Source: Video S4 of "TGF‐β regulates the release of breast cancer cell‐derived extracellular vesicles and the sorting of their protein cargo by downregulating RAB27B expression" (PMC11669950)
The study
The authors treat cultured human breast cancer cells with the cytokine TGF-β, or deplete the small GTPase RAB27B, and study the release and protein content of extracellular vesicles and the multivesicular bodies (MVBs) that produce some of them.

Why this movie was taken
It belongs to a set of three (Videos S3–S5) covering vehicle-treated, TGF-β-treated and RAB27B-knockdown cells. The file has no descriptive caption; from the order it is probably the TGF-β condition, but this is not certain. The cells are most likely MDA-MB-231. Red is mScarlet-CD63; CD63 is a tetraspanin used here to follow MVBs. Single panel, live TIRF microscopy (inclined HILO illumination, 100x objective) near the glass, at 37°C; treatments were given for 2 days before imaging. The methods state 5 Hz imaging; the file has 300 frames, about 1 min if every frame was kept. No clock or scale bar is visible.

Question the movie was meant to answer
How do CD63-labelled structures move in these cells, and how fast, for comparison with the other conditions?

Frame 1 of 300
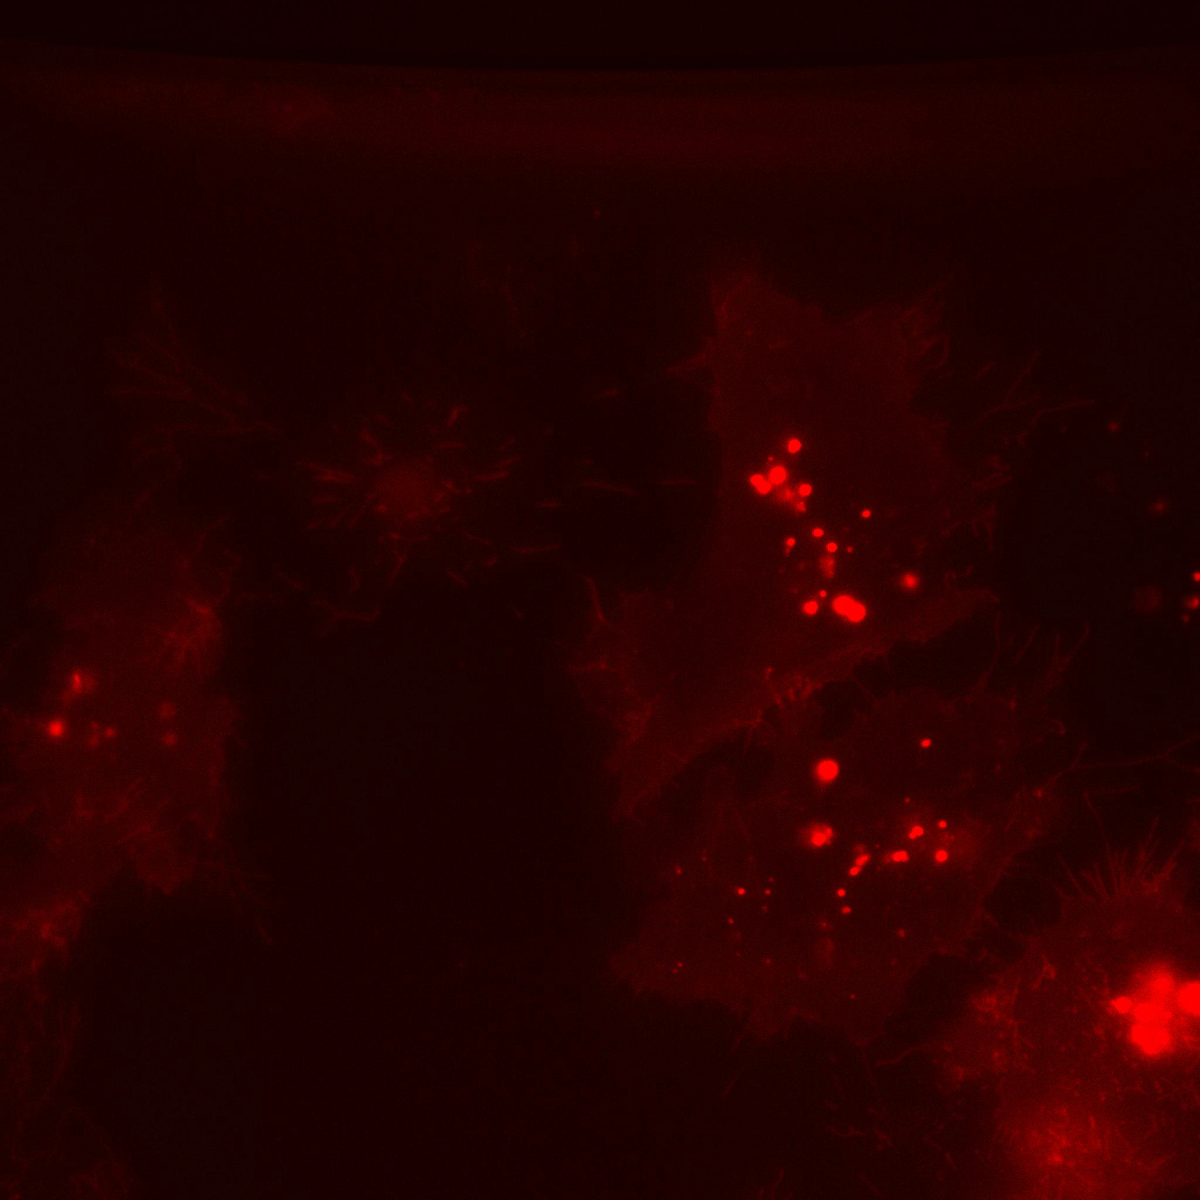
These breast cancer cells carry mScarlet-CD63 in two linked membrane pools: late endosomes, including MVBs, and the plasma membrane. CD63 is sorted into MVB membranes and the vesicles budding inside them. From other work, kinesins and dynein move MVBs along microtubules, actin and RAB27 proteins help hold them at the cortex, and they then either fuse with lysosomes for degradation or with the plasma membrane, releasing the internal vesicles as exosomes. CD63 also marks lysosomes, so a spot alone is not proof of an MVB. The experiment asks how far and how fast these carriers travel near the glass, probably after two days of TGF-β.

At the start, the two central spread cells hold most of their CD63 in bright compartments grouped in the cell interior, probably near the nucleus. The lower one also has small, dim puncta scattered toward its margin, candidates for peripheral carriers. The largest bodies may be swollen endosomes or tight clusters, since saturation and blur inflate their size. Surface CD63 faintly outlines flat cell bodies and thin filopodia or retraction fibres. The brightest cell, at the lower right, probably expresses more reporter or has a thicker endosome cluster. A single frame cannot yet separate moving carriers from tethered ones.

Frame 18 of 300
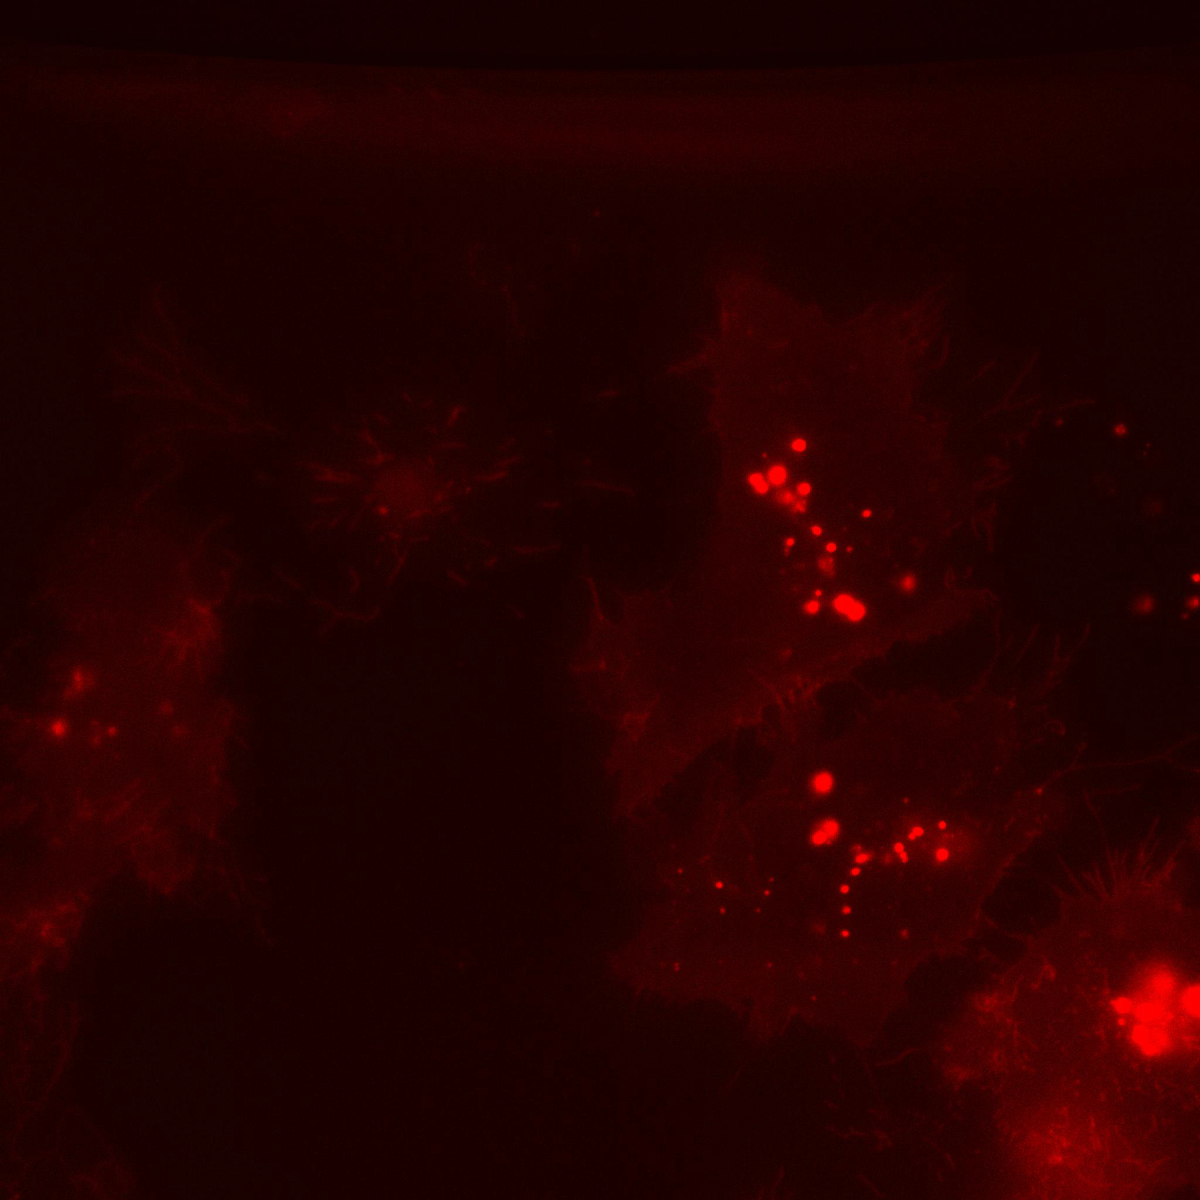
Over these roughly 3 s (if the recording is 5 Hz), the lower central cell moves some of its CD63 carriers while most others barely shift. One peripheral punctum stays nearly still, then travels toward the margin in the second half, a pause-and-run pattern that fits intermittent motor engagement on a microtubule. Another carrier joins the outer end of a line of puncta: one of two adjoining hazy bodies snaps into sharp focus within about half a second, then slips sideways into the line while its twin stays blurred. It most simply dropped toward the glass from deeper cytoplasm, so its place in the line does not show a shared track.

The cell's two largest CD63 bodies draw closer without touching; their slower shift suggests drag or tethering. An isolated punctum above them fades over about 2 s while drifting. That fits departure from the illuminated depth better than exosome release, since no burst or spreading signal is visible.

The upper cell's cluster mostly holds its arrangement, suggesting confinement or anchoring. In the neighbour at the right, two dim bodies brighten and sharpen, probably moving into the illuminated layer.

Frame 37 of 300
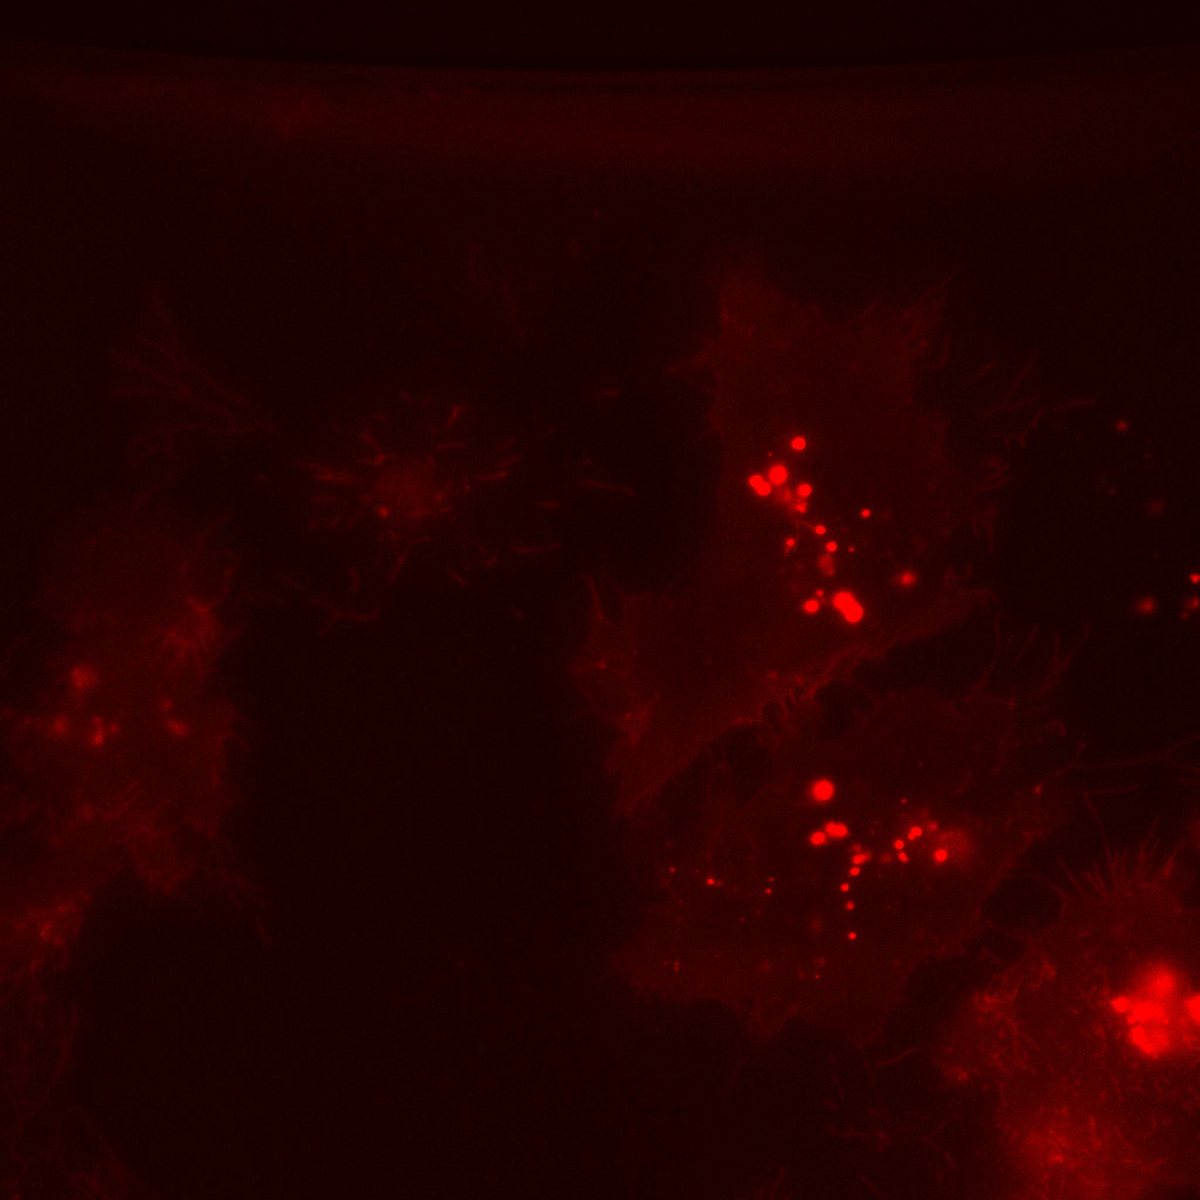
Over about 4 s (at 5 Hz), the upper cell draws a thin CD63-bearing thread out of the edge of its cluster, and by the end it reaches a small neighbouring body about one large-body diameter away. A membrane tubule pulled from a late endosome is the likeliest reading; in other cells, late endosomes and lysosomes project such slender tubules along microtubules (PMC10203878). The cluster's joined pair of large bodies also pivots by nearly 20 degrees, so this cluster is less static than it looks.

In the lower central cell, one of the two largest "bodies" resolves into separate compartments: an elongated mass parts in well under a second, then its inner member lengthens into what looks like a pair. This favours a tight cluster of docked late endosomes over one swollen MVB, though fission cannot be excluded. The other large body creeps toward it and then stops. Near the margin, one small punctum steadily closes on its neighbour until they nearly merge, which could be contact or overlap.

In the cell at far left, one compartment dims while others brighten, probably through changes in depth.

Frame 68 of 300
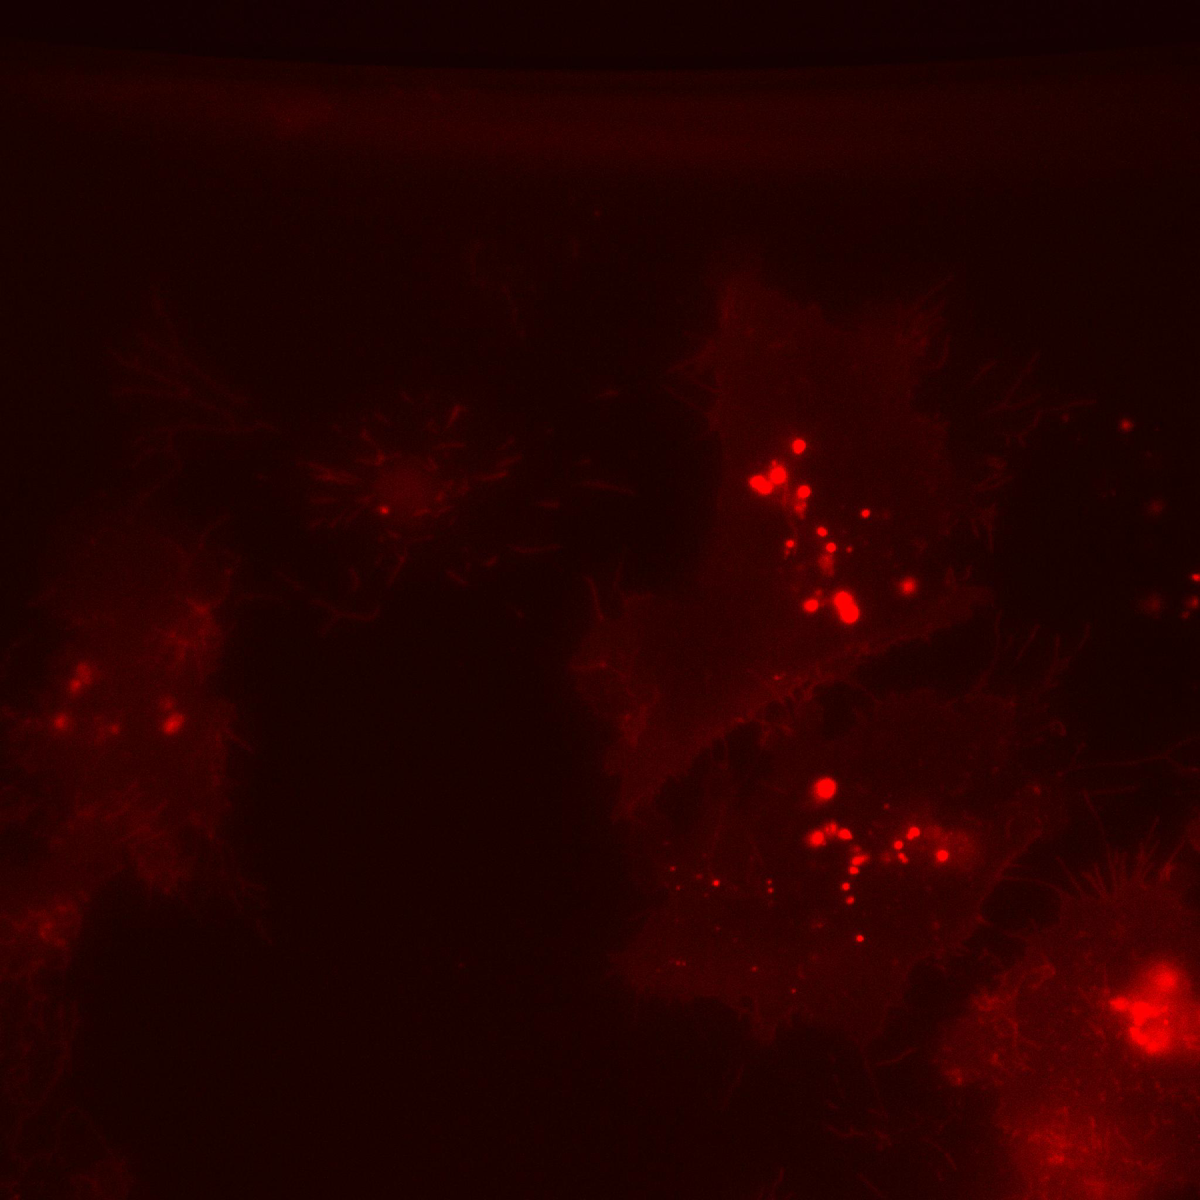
Over about 6 s (at 5 Hz), the upper cell remodels its thin CD63 thread. The thread comes away from the small body it had reached, lengthens past a neighbouring compartment to roughly two large-body diameters, bends, and then begins to shorten. A flexible tubule whose tip gains and loses its hold on microtubules would behave this way, though no microtubule is labelled. The joined pair beside it pivots a little further without parting, so the two are probably attached.

The lower central cell keeps its compartments mostly local. The outermost punctum of the line swings sideways for about 3 s, then returns most of the way without advancing, which suggests a tether, a bending microtubule or brief opposing motor engagement rather than steady transport. Nearer the margin, one small carrier instead creeps persistently outward by about one large-body diameter. The recently lengthened compartment separates into distinct members, strengthening the case for a docked cluster, and the large body above has stopped approaching it.

In the upper cell, an isolated body drifts toward the margin as it sharpens, probably nearing the glass.

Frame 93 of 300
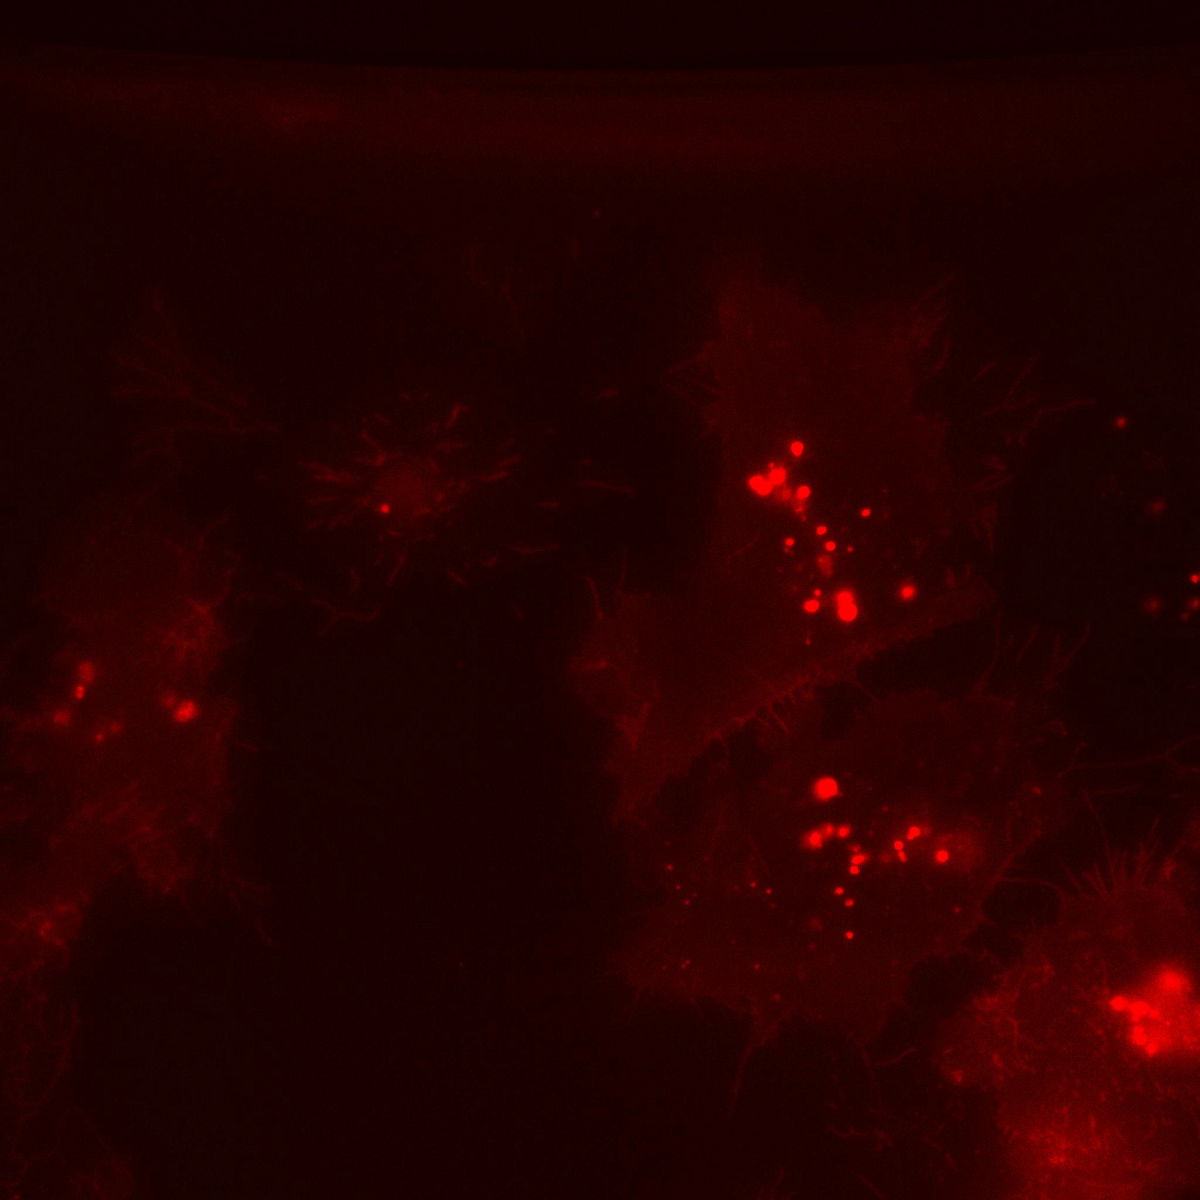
The lower central cell loses its brightest peripheral CD63 carrier from view in this interval, while its large interior compartments hold position. Over about 1.5 s (at 5 Hz) the punctum runs inward by more than half a large-body diameter, then within a single frame interval it drops from a bright spot to a wide, dim haze that is gone about half a second later. The haze keeps shifting inward and carries less total signal, which favours a fast dive out of the illuminated layer. Fusion with the plasma membrane would also disperse CD63, so this is a release candidate, not a demonstrated release.

In the neighbouring pair of small puncta, one member swings out and partly back around its partner, as if tethered. The outermost punctum of the line jumps sideways early and then stays put.

In the upper cell, the thin thread shrinks back toward the cluster and is lost by the end, while the joined pair pivots by another 14 degrees or so without parting. In the far-left cell, the brightest compartment moves toward the margin and a neighbouring mass resolves into two, more likely by separation of clustered endosomes than by fission.

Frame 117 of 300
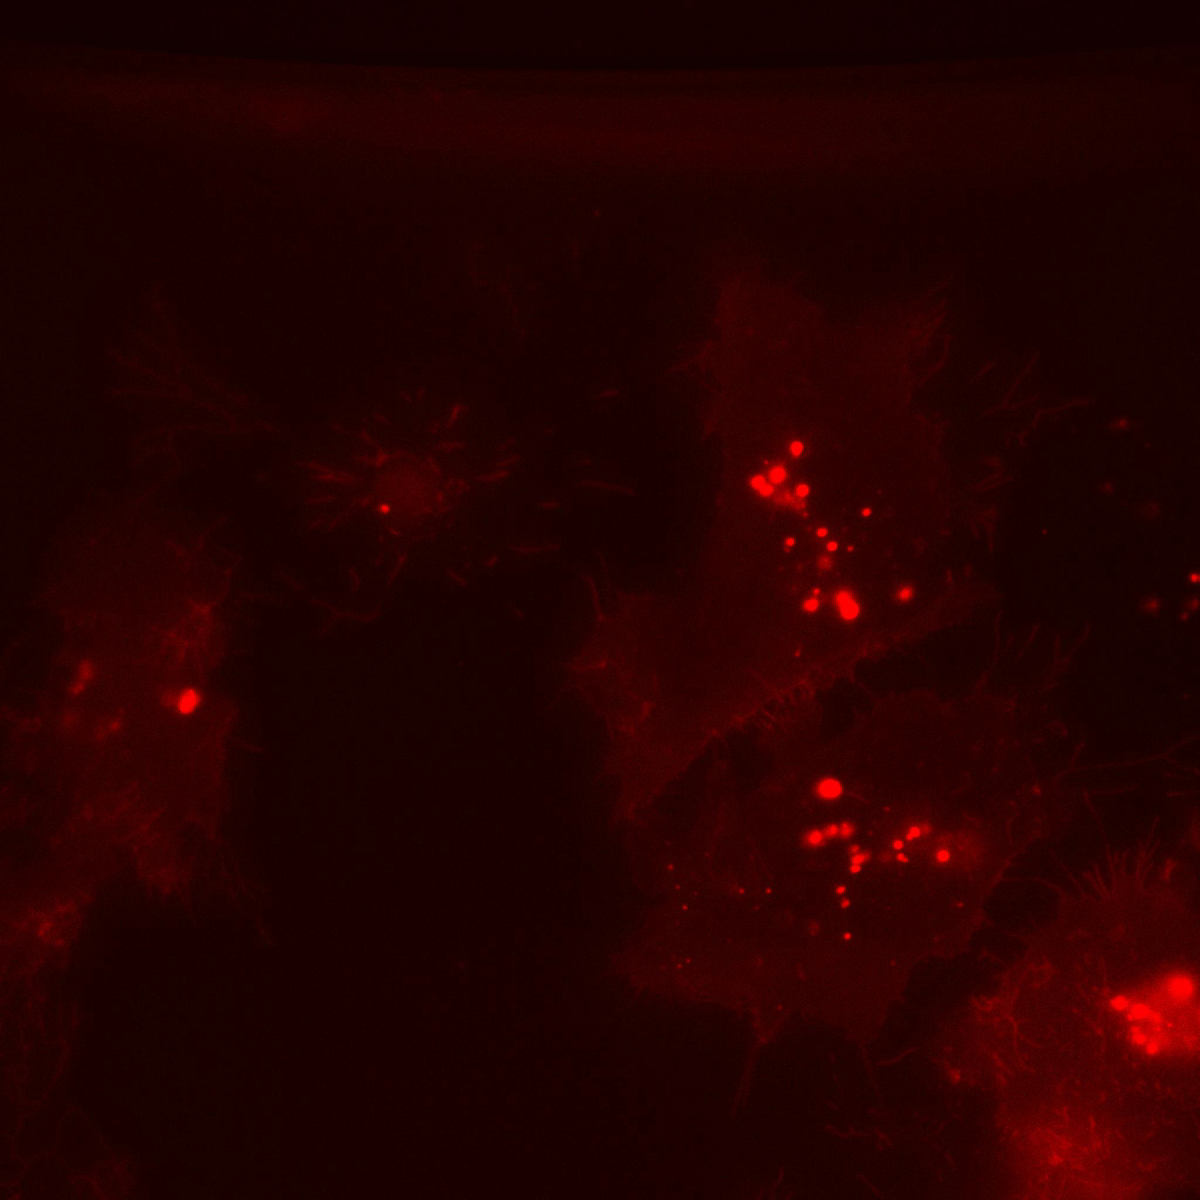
The lower central cell's largest CD63 body sends out a thin tubule over this interval. The tubule starts as a stub, grows to about one body diameter in roughly 3 s (at 5 Hz), and then holds its length. The body widens along the same axis and edges slightly toward the tubule as it grows, as expected if a motor pulls membrane from it. From other work, such tubules from late endosomes and lysosomes depend on microtubules (PMC10203878). They could carry membrane proteins out of the limiting membrane, though no cargo is seen leaving.

In the peripheral pair, the outer member backs away toward the margin while its partner stays put, fitting brief kinesin engagement, a slack tether or diffusion. The outermost punctum of the line barely moves.

In the upper cell, a short free thread near the side edge slides toward the cluster, probably a detached tubule carried inward. The joined pair turns partly back but remains attached, and a faint punctum below it creeps toward the cell edge. In the far-left cell, the brightest compartment shifts and brightens beside a dim companion that is still visible as a shoulder. No exosome release is evident.

